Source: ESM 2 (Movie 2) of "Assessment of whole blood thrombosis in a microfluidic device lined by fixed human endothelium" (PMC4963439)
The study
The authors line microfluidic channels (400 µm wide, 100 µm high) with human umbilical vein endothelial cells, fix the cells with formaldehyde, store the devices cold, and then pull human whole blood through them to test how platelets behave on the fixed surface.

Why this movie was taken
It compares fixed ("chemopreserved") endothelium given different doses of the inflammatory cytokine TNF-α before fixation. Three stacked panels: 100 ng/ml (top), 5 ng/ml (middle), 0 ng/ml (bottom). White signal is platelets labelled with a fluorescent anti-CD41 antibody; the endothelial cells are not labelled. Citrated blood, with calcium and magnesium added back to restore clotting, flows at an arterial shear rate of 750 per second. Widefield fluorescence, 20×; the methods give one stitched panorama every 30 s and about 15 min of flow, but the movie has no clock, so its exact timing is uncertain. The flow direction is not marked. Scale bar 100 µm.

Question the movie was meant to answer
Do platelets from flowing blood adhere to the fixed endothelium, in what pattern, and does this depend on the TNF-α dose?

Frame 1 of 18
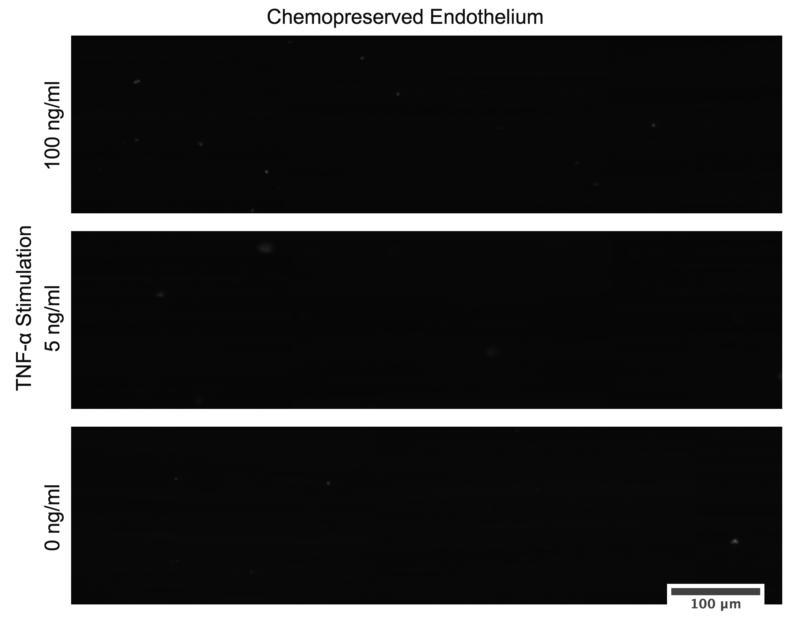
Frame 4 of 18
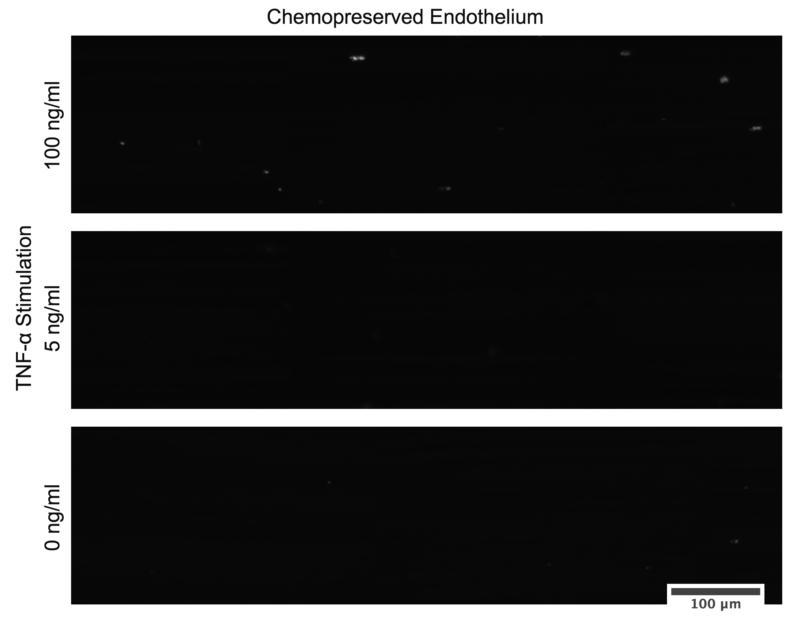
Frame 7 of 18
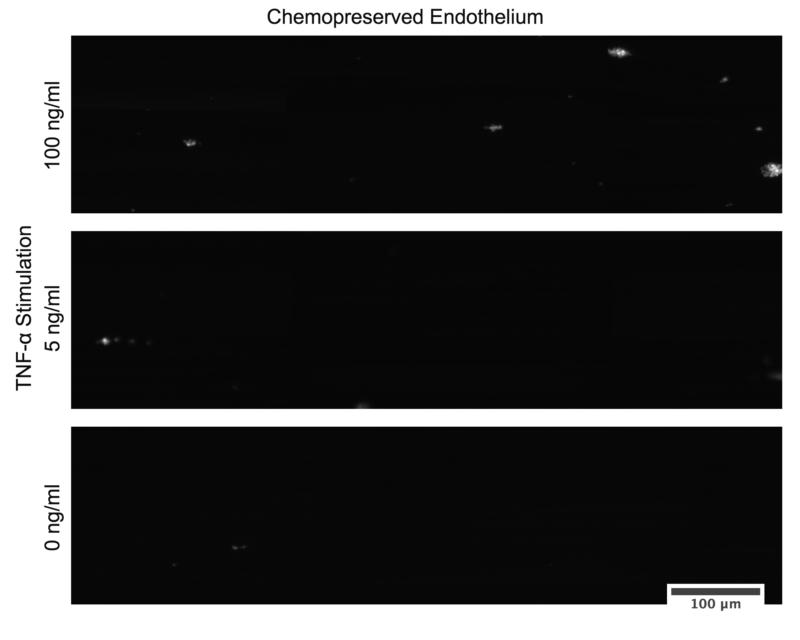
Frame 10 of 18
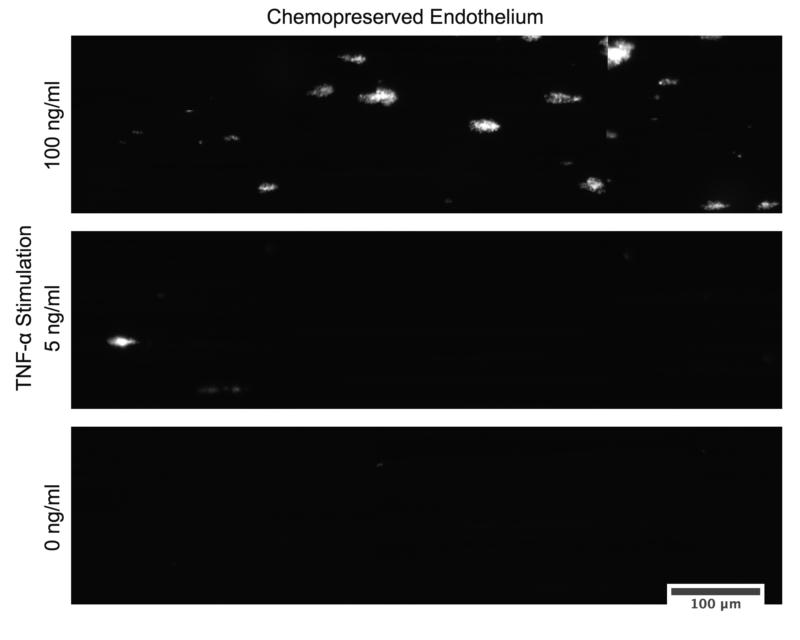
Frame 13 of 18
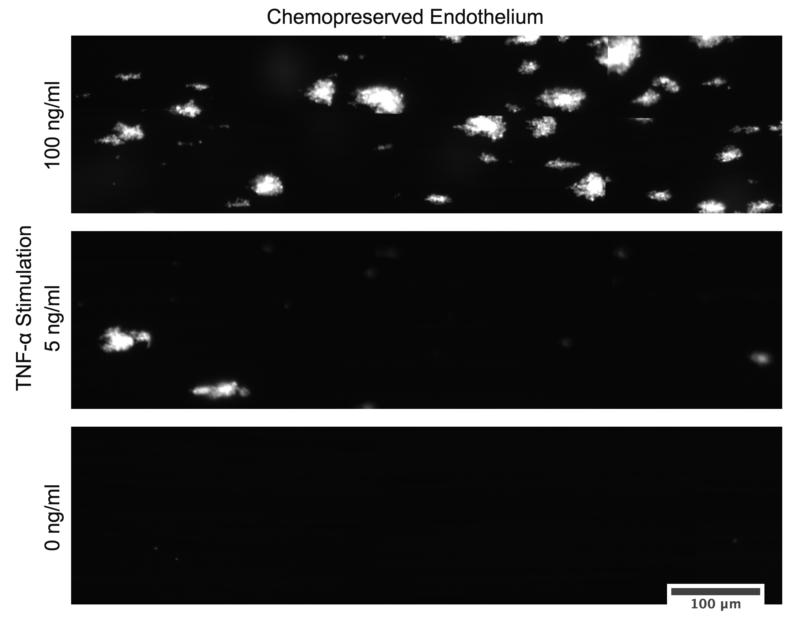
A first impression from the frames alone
One platelet-sized anchor stays put while a cluster forms on it and is shed, then later marks one end of a row of specks. Seen: a faint speck recurs at nearly the same spot in frames 1-6. In frame 7 a cluster about 15-20 µm long lies there, with one end at the speck's position. By frame 8 the cluster is gone and a speck is again at the original spot, where it stays through about frame 12. From about frame 13 a row of specks about 40 µm long lies on the side the cluster had occupied, toward which other aggregates also lengthened. Inference: the embolus broke between platelets and left its anchor, which may hold a flow-stretched VWF or fibrin strand. The notes inferred durable patches, but here the remnant itself can be followed. It stayed small while neighbours grew large, so being a durable anchor is not enough for growth.

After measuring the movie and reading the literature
A platelet speck outlasts a shed neighbouring clump
In one place on inflamed, fixed vessel-lining cells, a platelet-sized bright speck recurs while a clump of platelets appears a few micrometres away and is gone by the next frame, and a row of platelets later builds up on that same side.

Not testable here: whether one platelet persisted, whether the clump was attached to it, which way blood flowed, and whether a VWF or fibrin strand was present. The movie has one label, no flow mark and a nominal 30 s interval.

When platelets stick to an inflamed vessel wall, aggregates grow and some break away. At one site in the 100 ng/ml panel a faint peak recurs within about ±1-2 px in 18 of 18 frames. A clump about 13-15 µm long appears beside it in frame 7 only, and 7% of its signal remains in frame 8. From frame 12 a row forms on the same side, about 40 µm long with the speck by frames 14-15. The speck's pixels change every frame and registration is stable in frames 9-18, so copied video or drift is unlikely.

Three corrections matter. The clump lay beside the speck, with a dip to near background between them. The speck became brighter after frame 7, from 12-29 to 43-73 levels, so material was added or replaced. And the row did not stay small: its flux rose from 229 to 17,726 by frame 18, which removes the claim that an anchor was not enough for growth.

The counts narrow the idea. At 100 ng/ml 6 of 18 large losses left a small remnant, against 0.29 expected. But 12 left none, 0 of 11 did at 5 ng/ml, and 1 of 3 at 0 ng/ml. Only 2 of 18 had an earlier speck at the same spot, and only this one lasted. At (266,171) the early speck vanished with its cluster. Five of six remnants lay toward the right (p=0.11), and clusters extended leftward in 48 of 56 repeated comparisons. Growth into the wake of a right-hand attachment fits, but is inferred.

A strand is possible: Fig. 2c shows fibrin tails, and platelet-VWF strings on TNF-α-treated HUVEC are known from PMC5742325, the nearest paper opened. Against it, rows are widespread here, and fixed endothelium is said not to secrete VWF actively.

The source paper, read in full with all three figures, describes coverage and teardrop thrombi, not shedding or remnants; its time projection hides losses. The other movie has no blood.

Verdict: a real single-site example of known aggregate turnover. New is only the tracked sequence at one place. Faster imaging with VWF and fibrin labels and an unlabelled control would separate a lasting anchor from re-capture.

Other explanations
1. Re-capture at one adhesive spot by successive platelets (about 45%, a version of the best explanation). For: brightness rise; other spots, including (734,541) at 0 ng/ml, go and come back at one position. Against: a raw peak in every frame here.
2. A passing aggregate caught briefly beside an unrelated speck (about 25%). For: one frame only, separate peak, no remnant after 12 of 18 losses. Against: remnants exceed chance in this panel (6 versus 0.29); the row later fills the same strip.
3. VWF or fibrin strand as the needed cause of the row (about 15%). For: Fig. 2c shows fibrin trailing from aggregates; platelet-VWF strings are known on TNF-α HUVEC. Against: no strand label in this movie, rows and leftward growth are widespread, and fixed endothelium is said not to secrete VWF actively; surface or plasma VWF is still possible.
4. Autofluorescent debris in frames 1-7 (about 10%). For: faint, flat signal. Against: later rise. No unlabelled control exists.
5. Codec, drift or repeated-frame artefact (under 3%): box pixels change every frame, registration stable in frames 9-18.

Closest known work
Nearest opened: PMC5742325 (passages): CD41-labelled platelet-VWF strings on TNF-α HUVEC, removed by ADAMTS13. Same: inflamed HUVEC, platelets in rows. Differs: living cells, washed platelets, 2.5 dyne/cm²; no anchor followed through a shedding event in the passages read.
PMC6763557 (review passages): transient aggregates, tethers, VWF tethered at one point, emboli. Same: general mechanism. Differs: no single site tracked.
PMC7911484 (passages): whole blood on TNF-α-treated fixed HUVEC; no remnant or re-growth passage found.
PMC4963439 (opened): the source; no such account.
PMC6915557 (word search, no match) and PMC10174463 (passages): platelets on endothelium in chips; no matching account found.
Left as new: one tracked site with speck, shed clump, speck, then row. Searches 14-16 and 22-27 covered open titles and abstracts only, so older embolisation papers are not excluded.

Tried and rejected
Codec copying, drift and repeated frames: rejected. Chance co-location: rejected for remnants at 100 ng/ml by a same-window null (0.29, maximum 3 of 1,000), and for recurrence of small specks next frame (25 of 81 versus 0.13).
Went against the reading: dip between clump and speck in frame 7; brightness rise after it; 12 of 18 losses with no remnant; 0 of 11 at 5 ng/ml; only 2 of 18 with an earlier speck at the remnant's spot and 1 of 18 lasting; speck at (266,171), frames 1-5, vanished with its cluster and the spot stayed empty until about frame 12; right-half bias p=0.11. 'Durable anchor is not enough for growth' is not supported: the row beside it grew from 229 to 17,726 and reached 9,411 in frame 15 against a largest of 183,615. The (132,209) brightness trace was dominated by the panel edge and discarded.

